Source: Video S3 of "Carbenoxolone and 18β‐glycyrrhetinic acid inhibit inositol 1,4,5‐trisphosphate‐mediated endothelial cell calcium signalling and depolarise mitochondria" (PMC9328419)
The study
The authors open mesenteric resistance arteries from male Sprague-Dawley rats, pin them flat to expose the intact endothelium, and image calcium by widefield fluorescence. They test how two drugs widely used as gap junction blockers affect calcium signals evoked by acetylcholine or by light-released IP3.

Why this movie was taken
It compares one field of endothelial cells before and after carbenoxolone (CBX). Cells carry the calcium dye Cal-520 (grey, raw fluorescence) and caged IP3 (5 µM); green overlay marks calcium activity. A brief flash (about 1 ms) releases IP3 in a spot about 70 µm wide, which the caption says is marked by a yellow circle, after a 30 s baseline. Upper panel: Control. Lower panel: same preparation after 15 min rest, then 5 min in 100 µM CBX. Recorded at 10 Hz; printed clock 0.0 to 99.6 s. Scale bar 50 µm.

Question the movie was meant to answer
Where and when does calcium change after local IP3 release, and does this differ between the control and CBX recordings?

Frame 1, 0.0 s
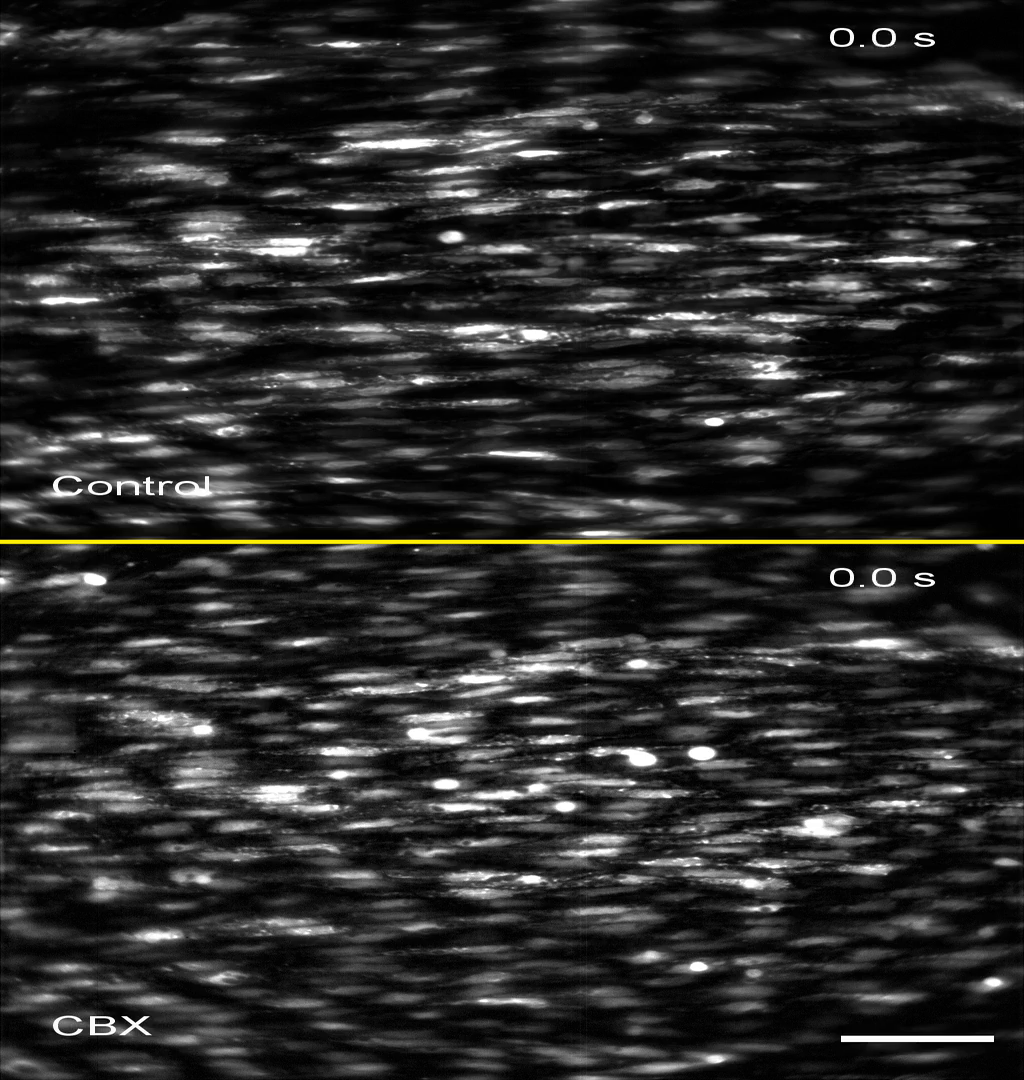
The endothelium here is a single sheet of thin cells lining a mesenteric artery, opened flat. Its cells lie parallel, an alignment that in intact arteries follows blood flow; the display is stretched almost twofold along that axis, and their true length is nearer three times their width. In endothelium generally, agonists such as acetylcholine drive phospholipase C to make IP3, which opens IP3 receptors on the endoplasmic reticulum. The released calcium activates nitric oxide synthase and calcium-gated potassium channels, relaxing the underlying muscle. Uncaging bypasses receptor and lipase in the flashed cells, so it tests two later steps: whether stores release calcium, and whether the signal reaches neighbours outside the flash. A loss of spread alone would fit junction block, whereas a weaker response inside the flashed cells would point to store release, IP3 receptors or cell health.

At time zero both recordings are at rest before uncaging, and no cell carries the activity overlay. Raw Cal-520 brightness varies between cells, probably reflecting dye loading and cell thickness as well as resting calcium, so it cannot be read as activity. Many of the same cells are recognisable in both panels, and the sheet remains aligned after CBX. More compact, very bright rounded bodies appear in the CBX recording (roughly 17 against 4); they could be stressed or loosely attached cells, but one frame cannot tie them to the drug.

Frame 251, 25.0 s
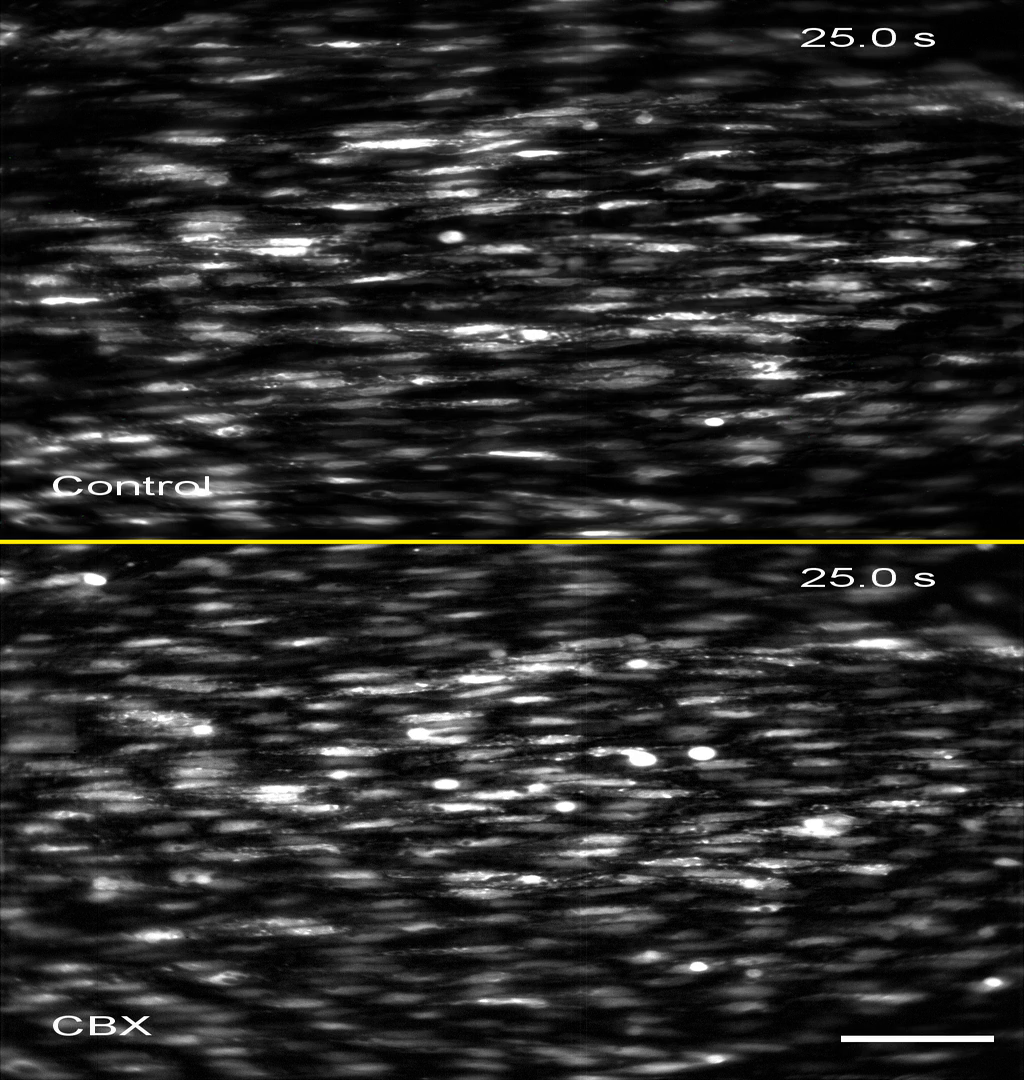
The endothelium stays at rest in both recordings: through 25 s no cell carries the activity overlay at any sampled moment, 0.2 s apart. The caged IP3 is therefore not detectably driving store release before the flash, as expected if the cage holds it inactive. Unstimulated endothelium in other preparations can show small, brief calcium events; any here stayed below what the overlay displays.

The CBX-treated sheet is equally quiet, so five minutes of drug has not left its cells visibly oscillating. That does not show that their stores are full or their IP3 receptors responsive, which only the flash, due at 30 s, can test. The grey Cal-520 picture behind the overlay is a still image in both panels, so it says nothing about calcium over time, or about whether the bright rounded bodies are attached or drifting. Only the overlay reports change.

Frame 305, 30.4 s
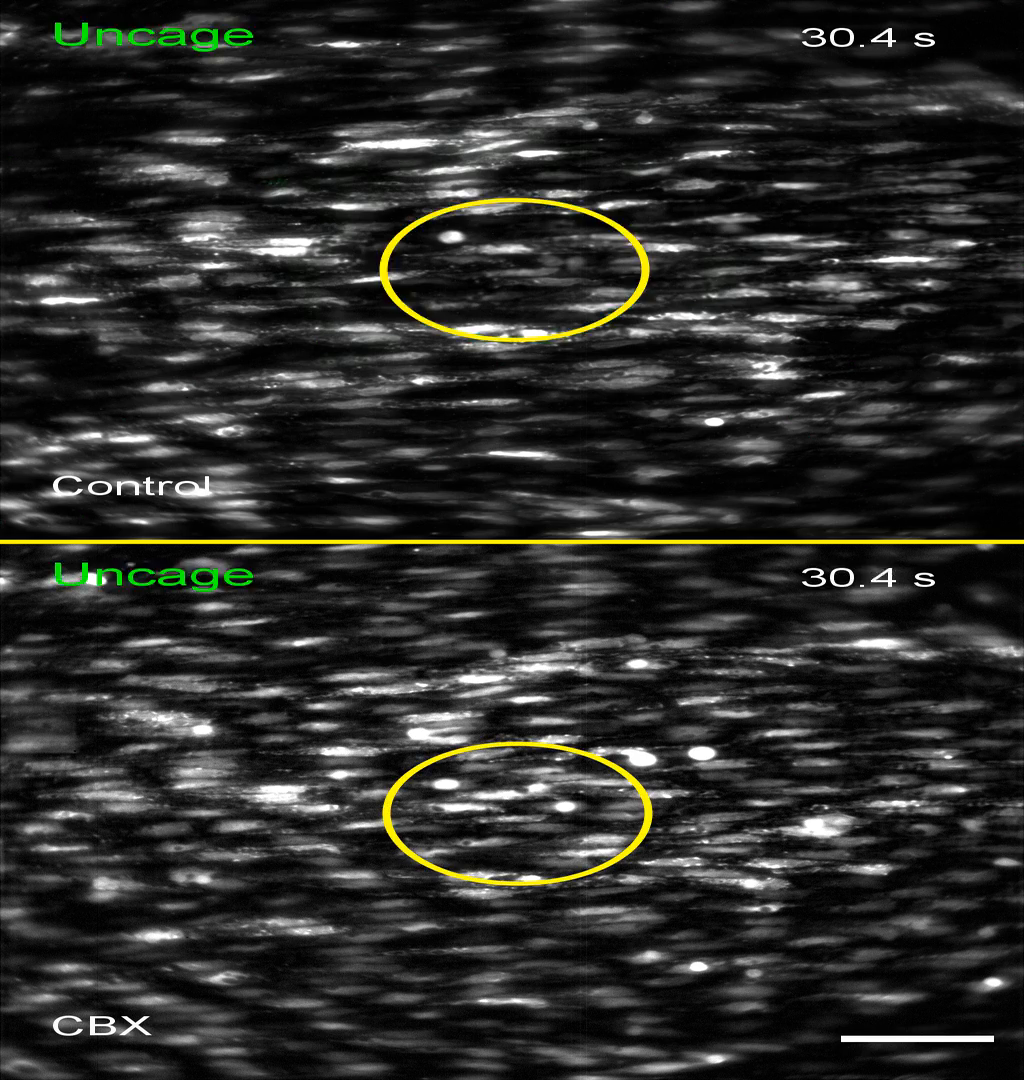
The flash has now been marked over matching groups of cells in both recordings, but neither group shows a clear calcium response at 30.4 s. In the control sheet one cell about 50 µm outside the spot carries a very faint overlay that began at 29.8 s, before the flash. It is probably a small spontaneous release, showing that at least one cell was already close to its release threshold.

Photolysis frees IP3 within milliseconds. In other cells, calcium release then follows after a delay that shortens as IP3 rises, because receptors must bind IP3 and early release must recruit more. This frame probably falls within that delay, or the label slightly precedes the flash. In the authors' companion control recordings the flashed cells are already active in the frame carrying the same label, so the delay here may be slightly longer. The matching silence therefore says nothing yet about CBX.

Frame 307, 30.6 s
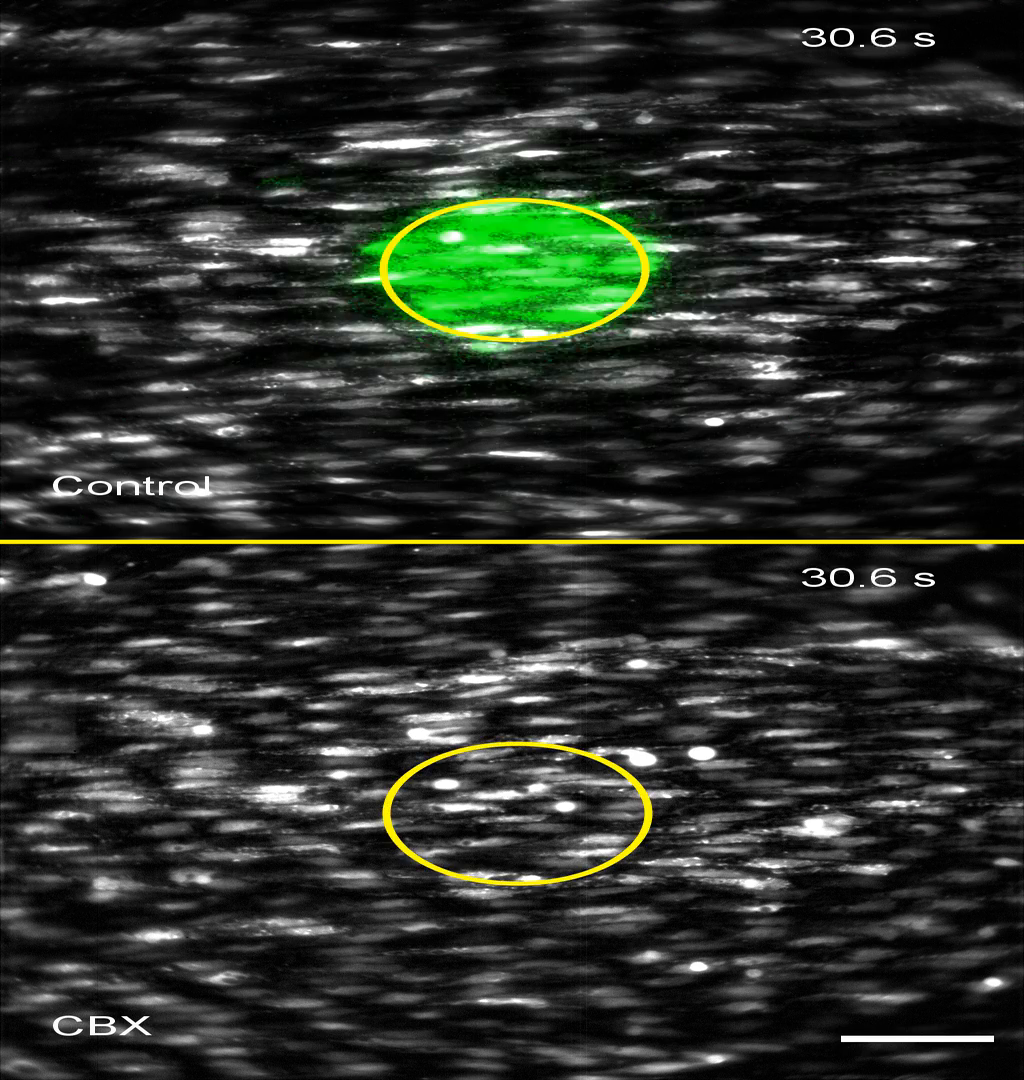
In the control sheet, the flashed cells have now released calcium almost together: within 0.2 s, the activity overlay goes from absent to dense across nearly the whole spot. Freed IP3 has probably opened receptors on each cell's endoplasmic reticulum. With no visible front crossing the spot, direct release in each cell explains this better than relay between neighbours. The overlay extends slightly past the edge, strongest along a few cell-shaped patches. These cells may straddle the boundary or catch stray light, so they do not yet show junctional spread. The cell about 50 µm outside that was faintly active before the flash has brightened, so its spontaneous signal may now be joined by the evoked one.

After CBX, the flashed cells show no overlay at the same clock time. Gap junction block alone would not predict this, because these cells should receive IP3 directly. Impaired store release is possible, but so are a slower response, depleted stores or caged IP3 after the first run, or weaker uncaging. Later frames can test only the delay.

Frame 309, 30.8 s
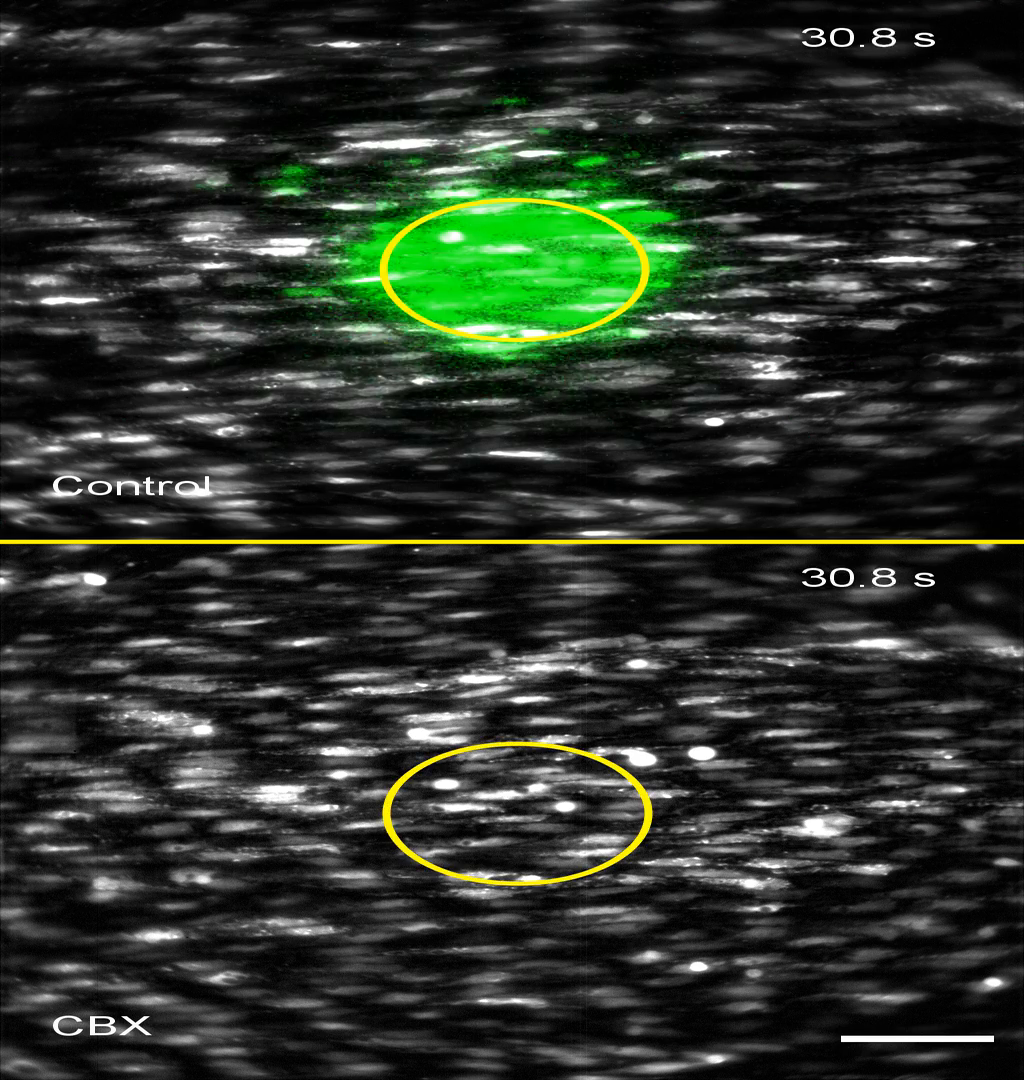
In the control sheet, calcium is now rising in endothelial cells outside the flash, while the flashed cells fill in until few gaps remain. The active area widens by about 13 µm in radius within 0.2 s, roughly 60 µm/s, and separate cell-sized patches appear tens of micrometres beyond it, mostly on one flank. Several have quieter cells between them and the spot, so this is not a smooth front. The pace resembles the 70-73 µm/s reported for IP3-evoked waves in intact arteries, where a connexin blocker did not reduce the spread and Gq-coupled receptors regenerated IP3 from cell to cell (PMC12243451). Such a relay could act here, but the farthest patches seem early even for it. Stray light may have freed a little IP3 there, with the most sensitive cells responding after a longer delay. Out-of-focus glow probably adds to the diffuse halo.

The outlying cell that was faintly active before the flash is now strong, with active neighbours; its first stirring was independent of the flash, but its steep rise belongs to this response.

After CBX, the flashed cells remain silent, now at least 0.2 s behind control.

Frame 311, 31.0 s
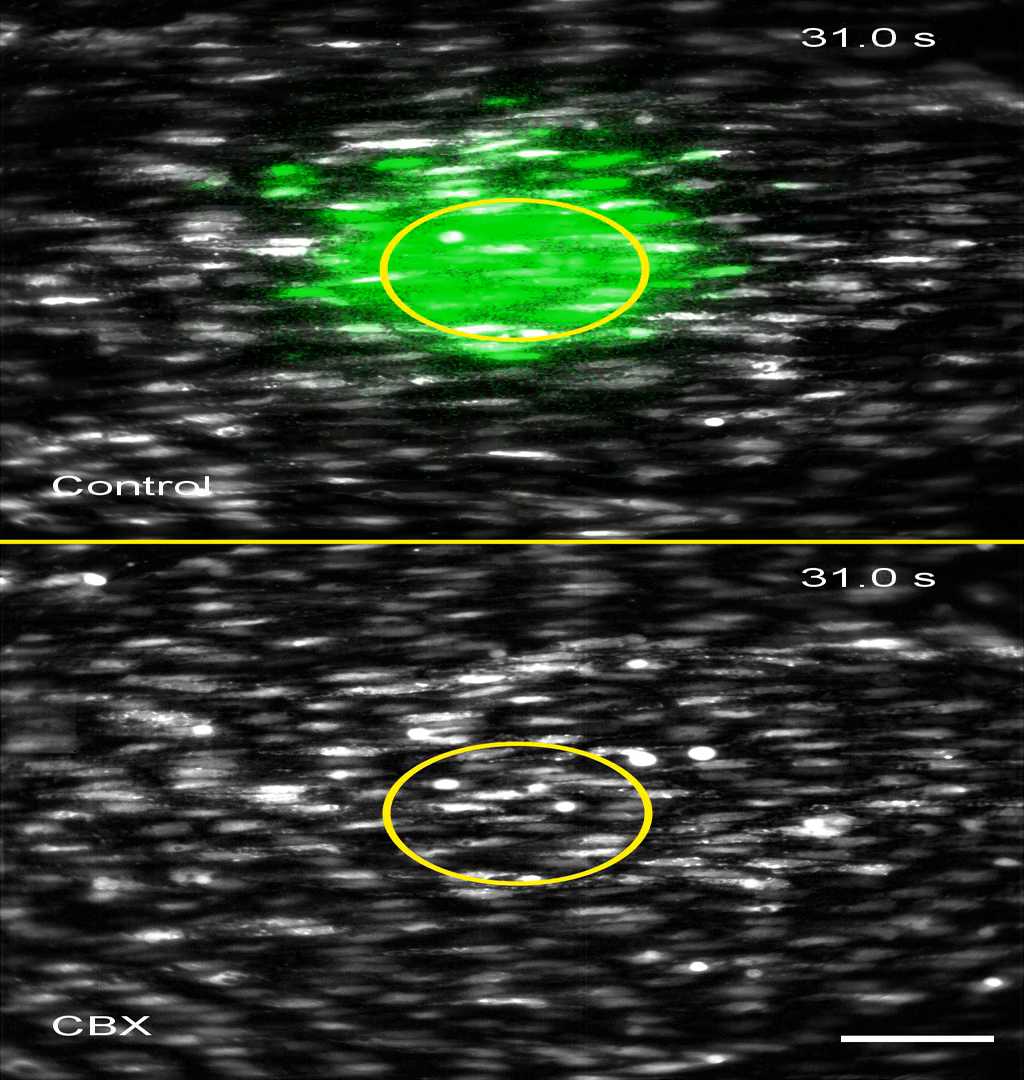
In the control sheet, calcium release is still recruiting endothelial cells outside the flash. Over 0.2 s, patches that were faint become strong and fill whole cell outlines, and newly active cells appear beside them and off both ends of the spot. Each cell brightens in place, which suggests that it is emptying its own stores, probably by calcium-assisted opening of IP3 receptors, rather than passively receiving calcium from the spot.

The order remains patchy. On the most responsive flank, one cell close to the spot strengthens only after a cell farther out, so there is no strict cell-by-cell relay. The opposite flank barely extends. Uneven coupling, IP3 sensitivity or stray light could all produce this asymmetry. Within the spot the overlay looks near its ceiling, so it no longer reports how much calcium rises there.

After CBX, the flashed cells are still silent 0.4 s after control cells were already active. A slightly longer delay is now a less likely explanation, though a much slower response is not excluded.

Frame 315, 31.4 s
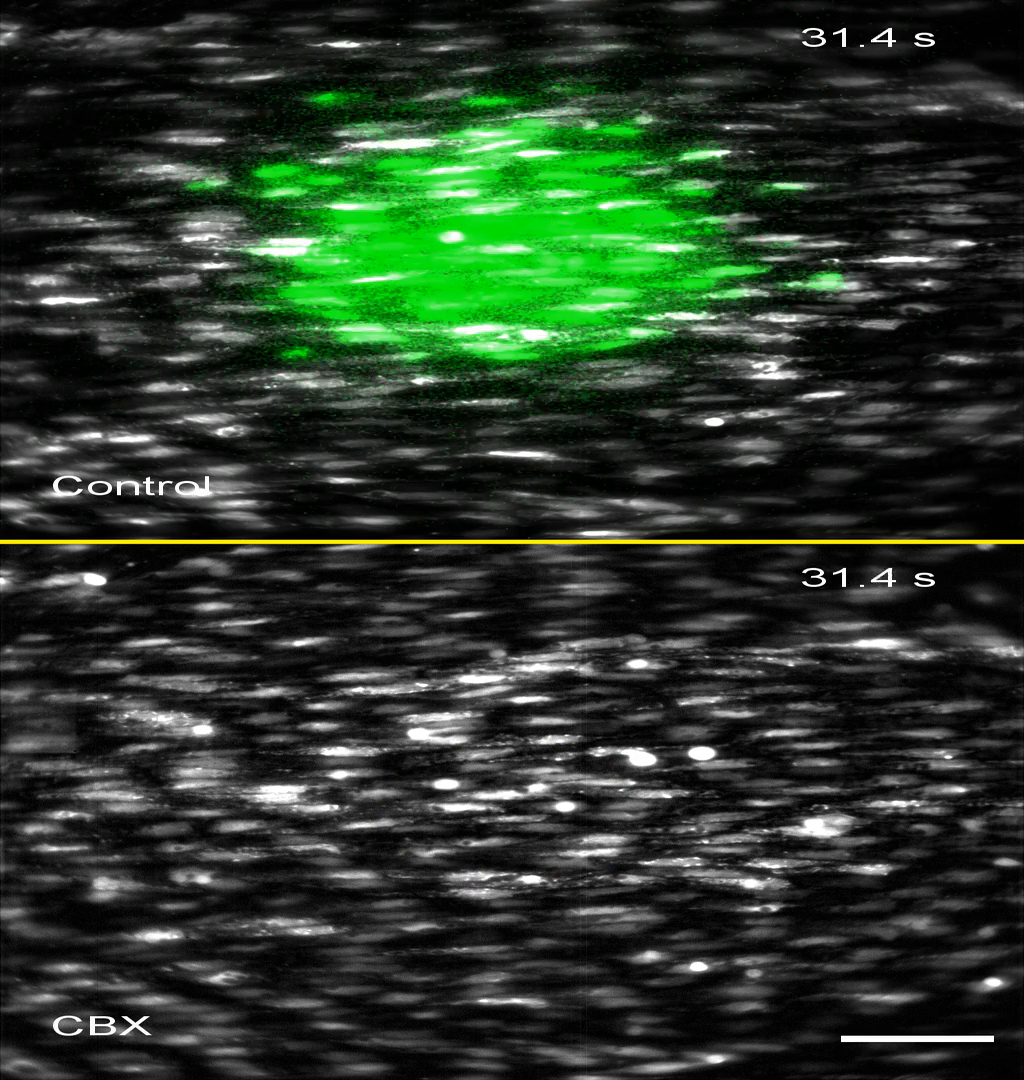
In the control sheet, the response is still spreading, and many cells that it seemed to skip are now joining in. Over 0.4 s, quiet cells between the spot and the outlying patches on the responsive flank brighten until much of that flank is active. They were late rather than unresponsive, probably because each cell crosses its release threshold at its own time, depending on IP3 exposure and receptor sensitivity.

New cells also switch on farther out. One beyond the end of the spot, roughly 50-60 µm from its edge, goes from quiet to strong with largely quiet cells between. Passive IP3 diffusion through junctions would struggle to reach it this soon; regenerative release, faint uncaging by stray light or an independent event remain possible. The opposite flank gains only a narrow rim, so the asymmetry persists. The flashed cells show no recovery yet.

After CBX, no cell responds, now 0.8 s after control cells were already active, so the failure still includes the flashed cells themselves.

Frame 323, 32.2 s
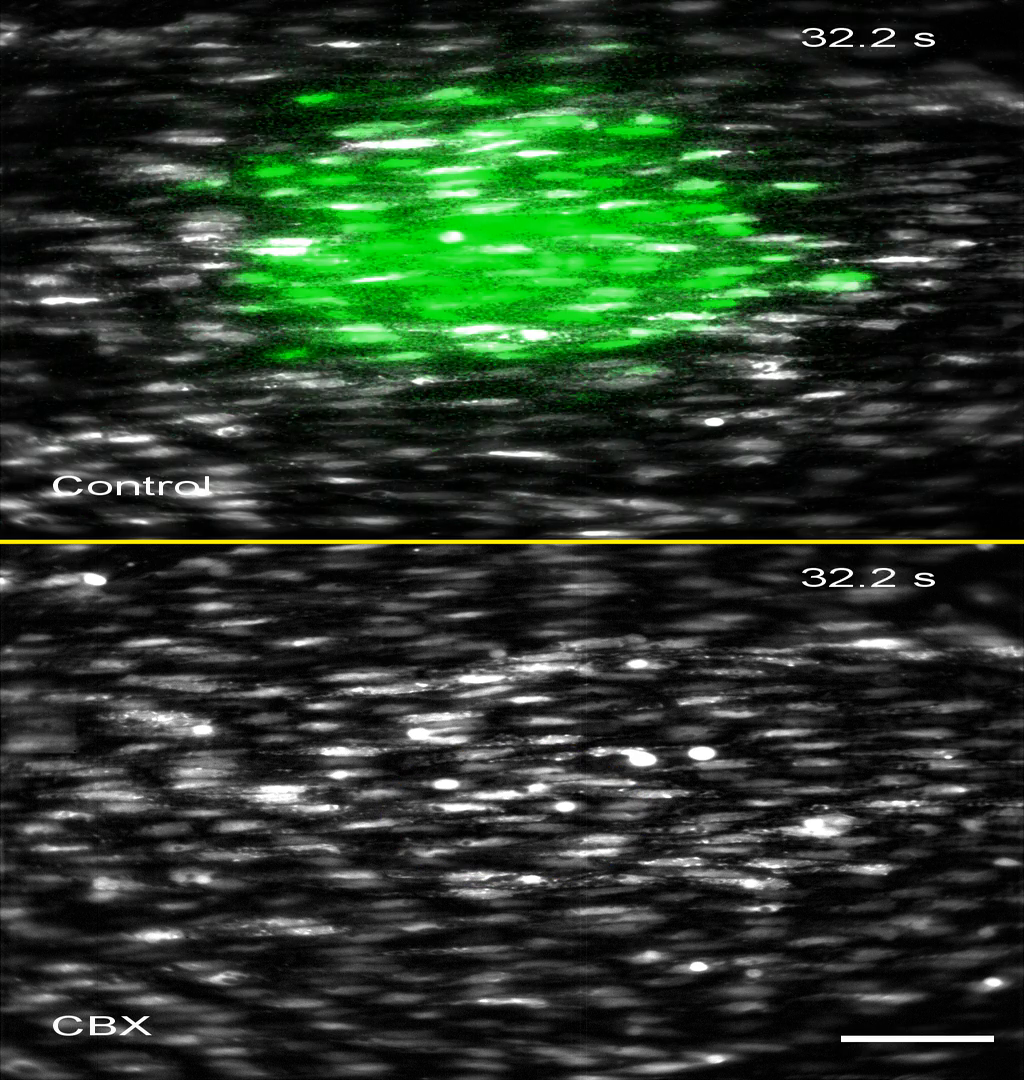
In the control sheet, recruitment is slowing at the edge while the first responders may be starting to clear calcium. Over 0.8 s, cells at both ends of the active region and the outermost cells of the responsive flank strengthen. The isolated cell beyond one end brightens and its signal lengthens away from the spot, which could be a wave crossing that cell or a neighbour joining in. On the quieter flank, a faint patch rises gradually beyond the rim, so that side is delayed as well as weak.

Inside, the nearly continuous overlay breaks into distinct cells with darker gaps, most clearly toward the responsive flank. Calcium pumps returning calcium to stores or out of the cell, with waning release, could explain this early decline; fading out-of-focus glow probably contributes. The most central cells remain near the display ceiling, so their recovery cannot yet be judged.

After CBX, both flashed and surrounding cells remain silent 1.6 s after control release began, making a mere slowing still less likely.

